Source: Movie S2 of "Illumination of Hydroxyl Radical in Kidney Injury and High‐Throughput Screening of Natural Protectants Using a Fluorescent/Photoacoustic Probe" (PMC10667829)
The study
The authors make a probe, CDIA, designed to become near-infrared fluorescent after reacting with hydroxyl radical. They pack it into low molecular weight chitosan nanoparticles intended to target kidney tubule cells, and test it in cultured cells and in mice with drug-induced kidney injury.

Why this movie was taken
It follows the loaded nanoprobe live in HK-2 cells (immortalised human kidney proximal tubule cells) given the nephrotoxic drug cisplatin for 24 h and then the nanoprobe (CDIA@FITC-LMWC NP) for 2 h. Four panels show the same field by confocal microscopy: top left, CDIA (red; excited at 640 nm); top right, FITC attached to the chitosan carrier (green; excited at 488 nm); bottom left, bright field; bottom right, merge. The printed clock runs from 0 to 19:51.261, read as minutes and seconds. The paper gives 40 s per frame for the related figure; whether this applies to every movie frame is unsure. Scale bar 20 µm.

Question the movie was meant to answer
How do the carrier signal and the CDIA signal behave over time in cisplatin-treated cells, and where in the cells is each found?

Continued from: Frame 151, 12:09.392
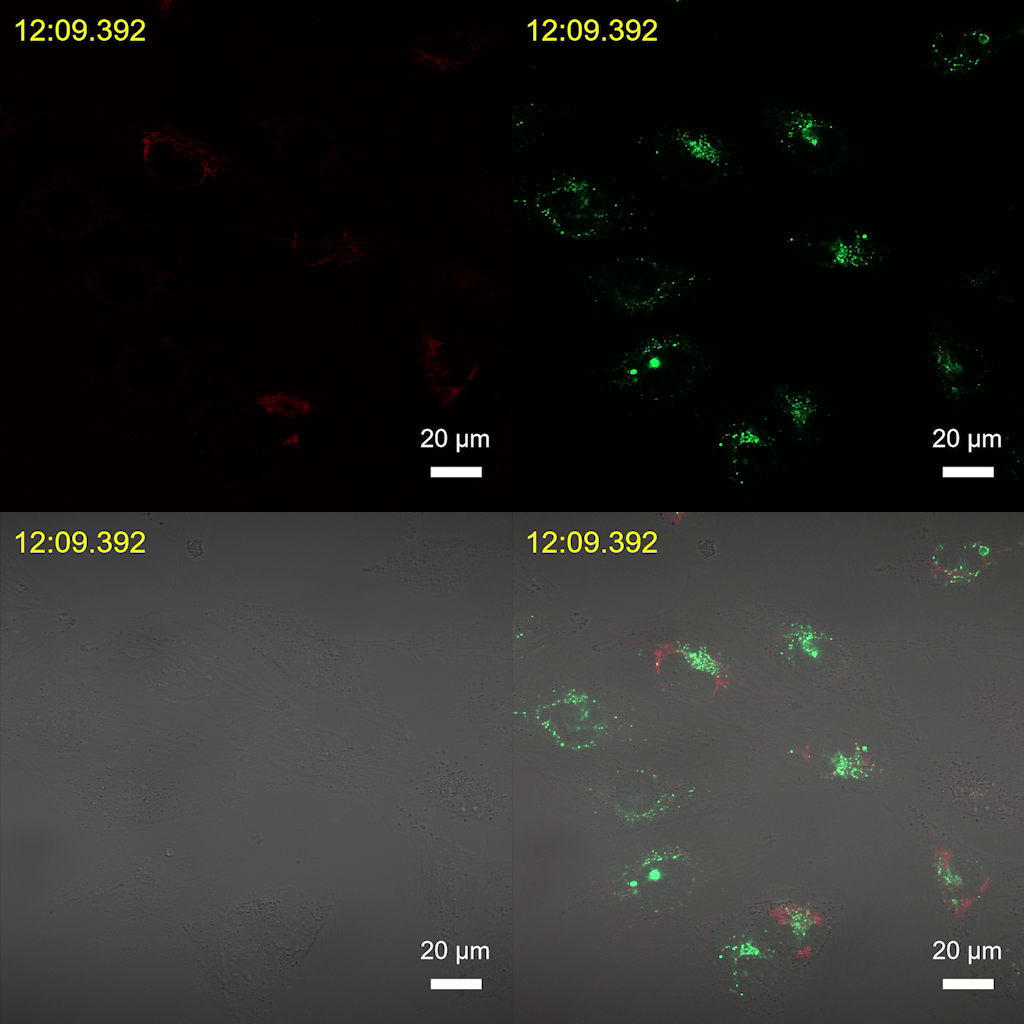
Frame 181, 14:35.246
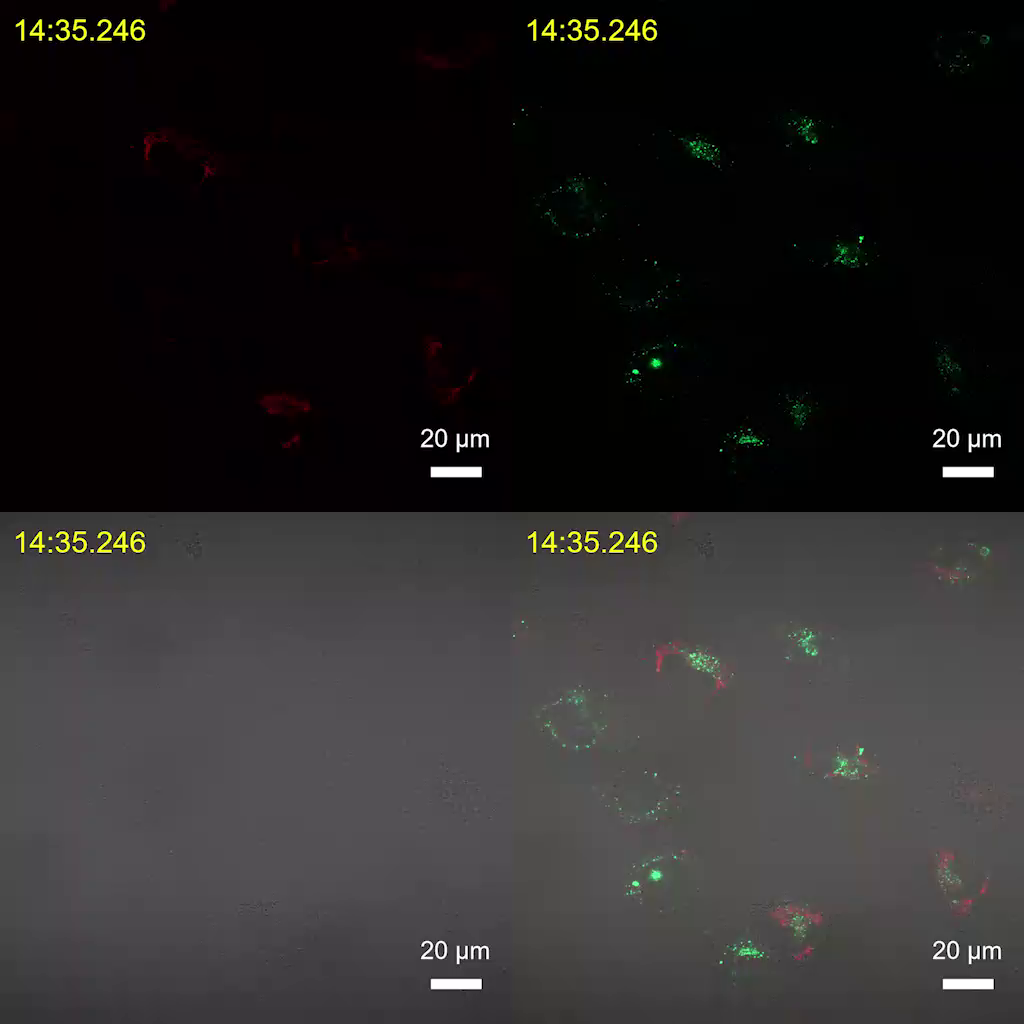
The HK-2 cells keep their carrier in the same vesicular pools while its FITC signal fades further, and CDIA is still rising, but more slowly. FITC has dropped to less than half of its starting level in nearly every cell, including the ring-like body, yet the clusters stay beside the nuclei and FITC does not spread through the cytoplasm. A loss this uniform, across cells with different carrier loads, fits photobleaching better than export, although its late onset still leaves room for a change in vesicle pH or scanning. Compression exaggerates the final drop and also blurs CDIA's thread-like texture.

Just before that blur, at 14:10, CDIA had gained roughly another tenth to a fifth since 12:09 in the upper cell, the right-hand lower cell, the right-of-centre cell and the cell with the ring-like body. The slowing gain suggests that available dye is running out, or that bleaching of the product begins to offset activation; its unchanged layout suggests retention on membranes.

In the right-of-centre cell, bright bodies at the cluster's edge appear paired or elongated and resist the general fading. Vesicles may be meeting there, but fusion is not resolved.

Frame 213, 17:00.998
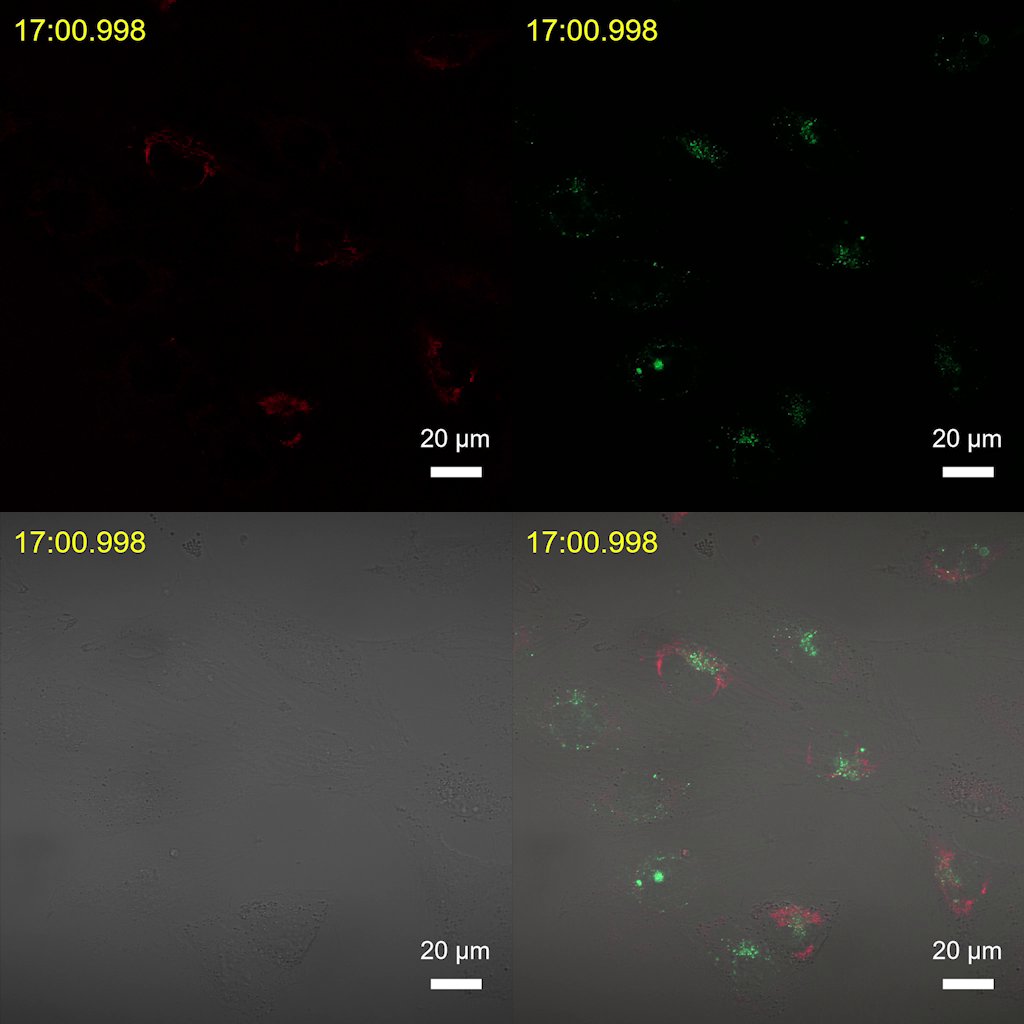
The HK-2 cells bring their CDIA signal to a plateau: after a last small gain it changes little from about 16:00. The product lies on the same thread-like perinuclear network as before. Strands curve around the nucleus in the upper cell and cross the right-of-centre cell, and faint signal outlines dark nuclei in the left-hand cell, the cell below it and the one with the two large FITC bodies. These weak cells have kept pace proportionally, which supports graded activation over fixed background. The strands favour mitochondria, with ER still possible, as the place where the product collects; they do not locate the radical.

FITC keeps fading, to about 30% of its starting level, and the two large bodies have now come out of saturation and dim as well. The clusters remain perinuclear, though the left lower cell's compact bar loosens into scattered puncta. In the right-of-centre cell, the paired bodies shift apart and one distinct body remains at the cluster's edge, so fusion gains no support.

The cells stay attached, with no clear blebbing. The margin of the cell near the right edge, facing its neighbour, has sharpened into a bright ridge in bright field, perhaps slight retraction or thickening of that edge.

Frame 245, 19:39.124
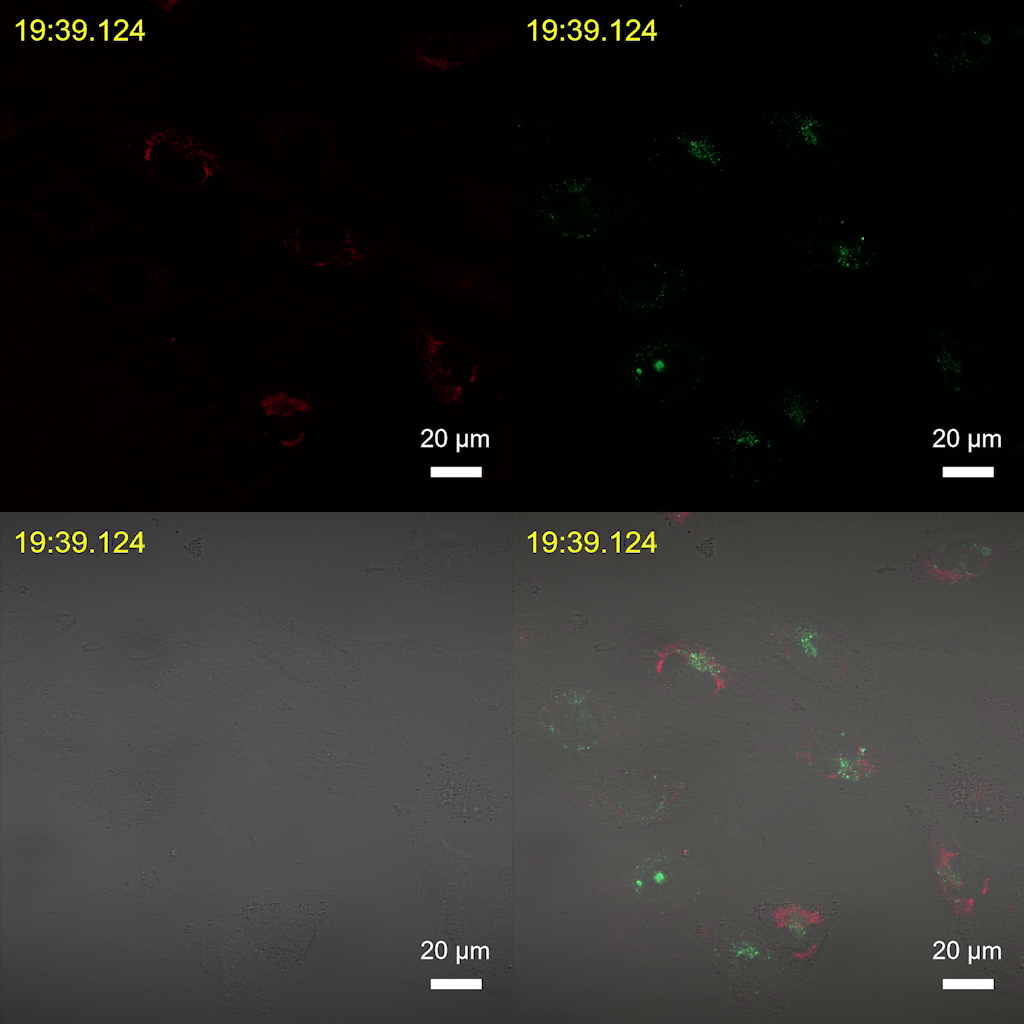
The HK-2 cells remain at the plateau: CDIA stays on the same perinuclear networks, level or a few percent dimmer than at 17:00 in the brightest cells, and the weak left-hand cell and the one below it do not rise further. This stability suggests retention on membranes, with any remaining activation balanced by bleaching or loss. All cells levelled off at about the same time, as they rose together, so a shared limit such as exhausted probe is a plausible guess.

Vesicle traffic also continues. In the cell below the left-hand one, puncta shift from a scattered band toward an arc around the nucleus. FITC still dims, but more slowly than between 10:00 and 15:00, and without spreading into the cytoplasm, which argues against mass carrier release. Two pale, rounded bodies appear in bright field and come to rest beside the cell with the two large FITC bodies; they drifted in, so they are probably loose material rather than blebs from it.

Across the movie, carrier remains in vesicles while CDIA lights elsewhere, consistent with separation of cargo from carrier. Without untreated or radical-scavenged cells here, the movie cannot attribute that rise to cisplatin-driven hydroxyl radical rather than repeated illumination.

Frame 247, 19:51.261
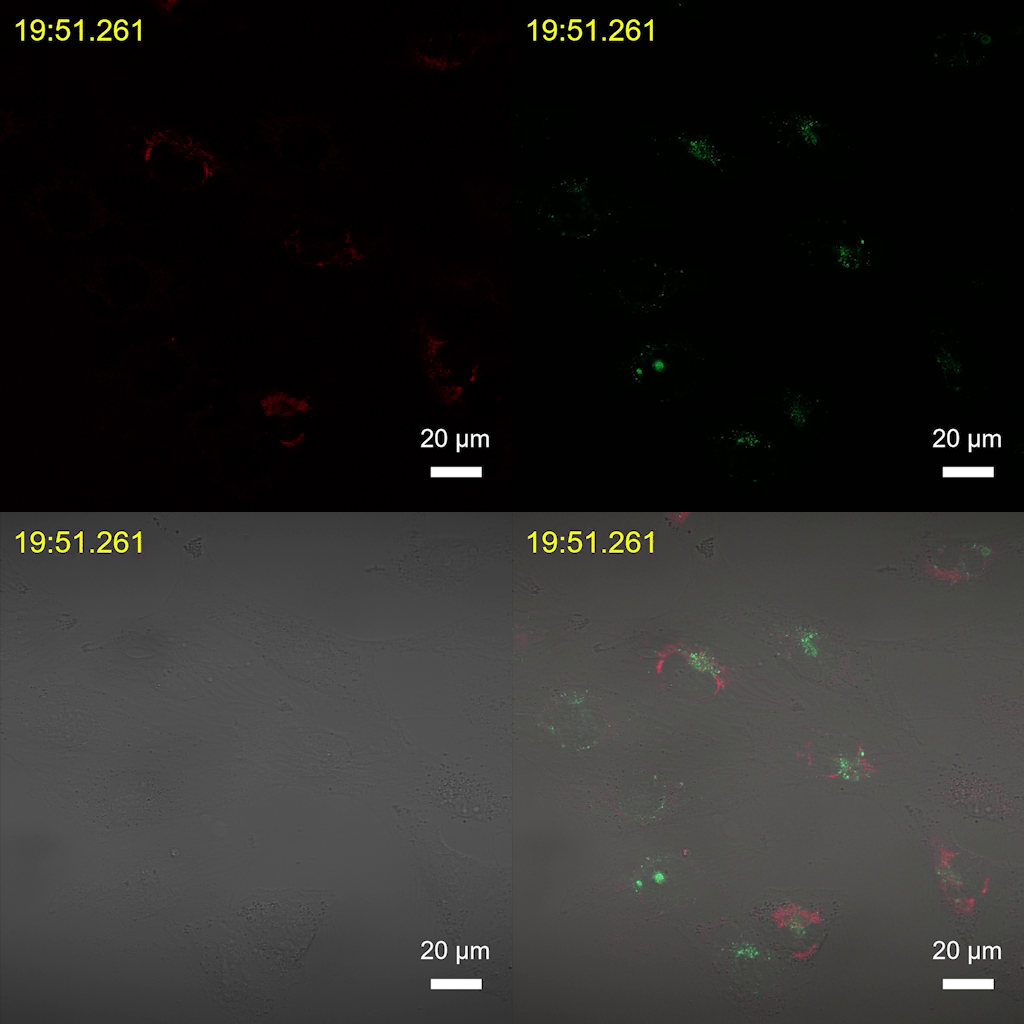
The HK-2 cells do not visibly change their CDIA distribution over these last 12 seconds: the strands around the upper cell's nucleus and the patches flanking the carrier in the right-hand lower cell keep their shape and strength. The product therefore behaves as membrane-held dye, although so short an interval cannot rule out slow activation or loss. Carrier clusters and the two large bodies also stay in place. A few peripheral FITC puncta, including one beyond the right-of-centre cell's cluster, fade or leave focus, which is within the frame-to-frame flicker of small moving vesicles.

The movie ends with carrier and active dye largely in different places, and with carrier load still a poor guide to activation. One alternative to escape from endosomes deserves adding: some CDIA may have leaked from particles before uptake and entered the cells separately. Both routes would give this pattern, so the separation does not by itself show intracellular release.

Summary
HK-2 cells, derived from the proximal tubule, take up the chitosan carrier into vesicles; CDIA should fluoresce only once hydroxyl radical oxidises it. At 00:00 FITC already filled puncta, mostly clustered beside nuclei, so uptake largely preceded the movie. Small vesicles kept rearranging, probably on microtubules, while the main clusters and two large bodies stayed nearly put. CDIA was very dim at first but already lay in thread-like perinuclear cytoplasm, suggesting mitochondria or ER, and it kept that layout. Its loss at 03:14 was compression. It rose gradually in every cell, was clearly stronger by 04:51, reached half its final level near 09:30 in the bright cells, and levelled off at about 16:00, six to eight times its early level in most cells. FITC held nearly steady for eight minutes, halved by about 13:30, and was near a quarter or less by the end, without spreading. Photobleaching probably contributes, but the late onset is not what simple bleaching predicts, so quenching, vesicle pH or scanning changes remain possible. The cells stayed attached, with no clear blebbing, so the signals changed without overt death.

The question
The movie answers this partly. It shows the trends: CDIA rises from near background at 00:00 to a plateau from about 16:00, while FITC falls mainly between 09:55 and 17:00. It also shows location: FITC stays in perinuclear puncta, and CDIA lies on a network around the nucleus, between and beside them, best seen in the upper cell and the right-hand lower cell in the 09:55 and 19:51 merges. This is consistent with cargo separating from carrier, but the network was labelled from the start, no transfer from vesicle to network is seen, and dye leaking before uptake would look similar. In the paper's other movie, where CDIA is imaged with Hoechst, it shows the same perinuclear threads and no comparable rise over nearly 15 minutes. The layout therefore does not need visible carrier puncta, and scanning alone does not always raise the signal, though the dye there was already bright and the excitation differed. Without organelle markers, untreated cells, a radical scavenger or matched illumination controls, the movie cannot identify the compartment or attribute the rise to cisplatin-induced hydroxyl radical.

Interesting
First, carrier load does not predict CDIA: across ten cells the two are unrelated. The heavily loaded left-hand cell and the cell with two large FITC bodies stay dim, while moderately loaded cells light up. Oxidant production, antioxidant capacity or dye escape may differ. I am fairly sure of the mismatch, unsure of its cause; a second radical reporter and total-dye measurement in single cells would test it.

Second, cells differ several-fold in CDIA level but rise and level off almost together. A common driver, such as dye supply or illumination, would explain this better than independent bursts of radical. I am moderately confident; varying the scan interval, or imaging only the first and last time points, would test illumination.

Third, CDIA keeps a stable thread-like network. The product may bind mitochondria or ER wherever it was oxidised. I am moderately confident; organelle markers, pre-oxidised CDIA and mitochondrial depolarisation would separate binding from local oxidation.

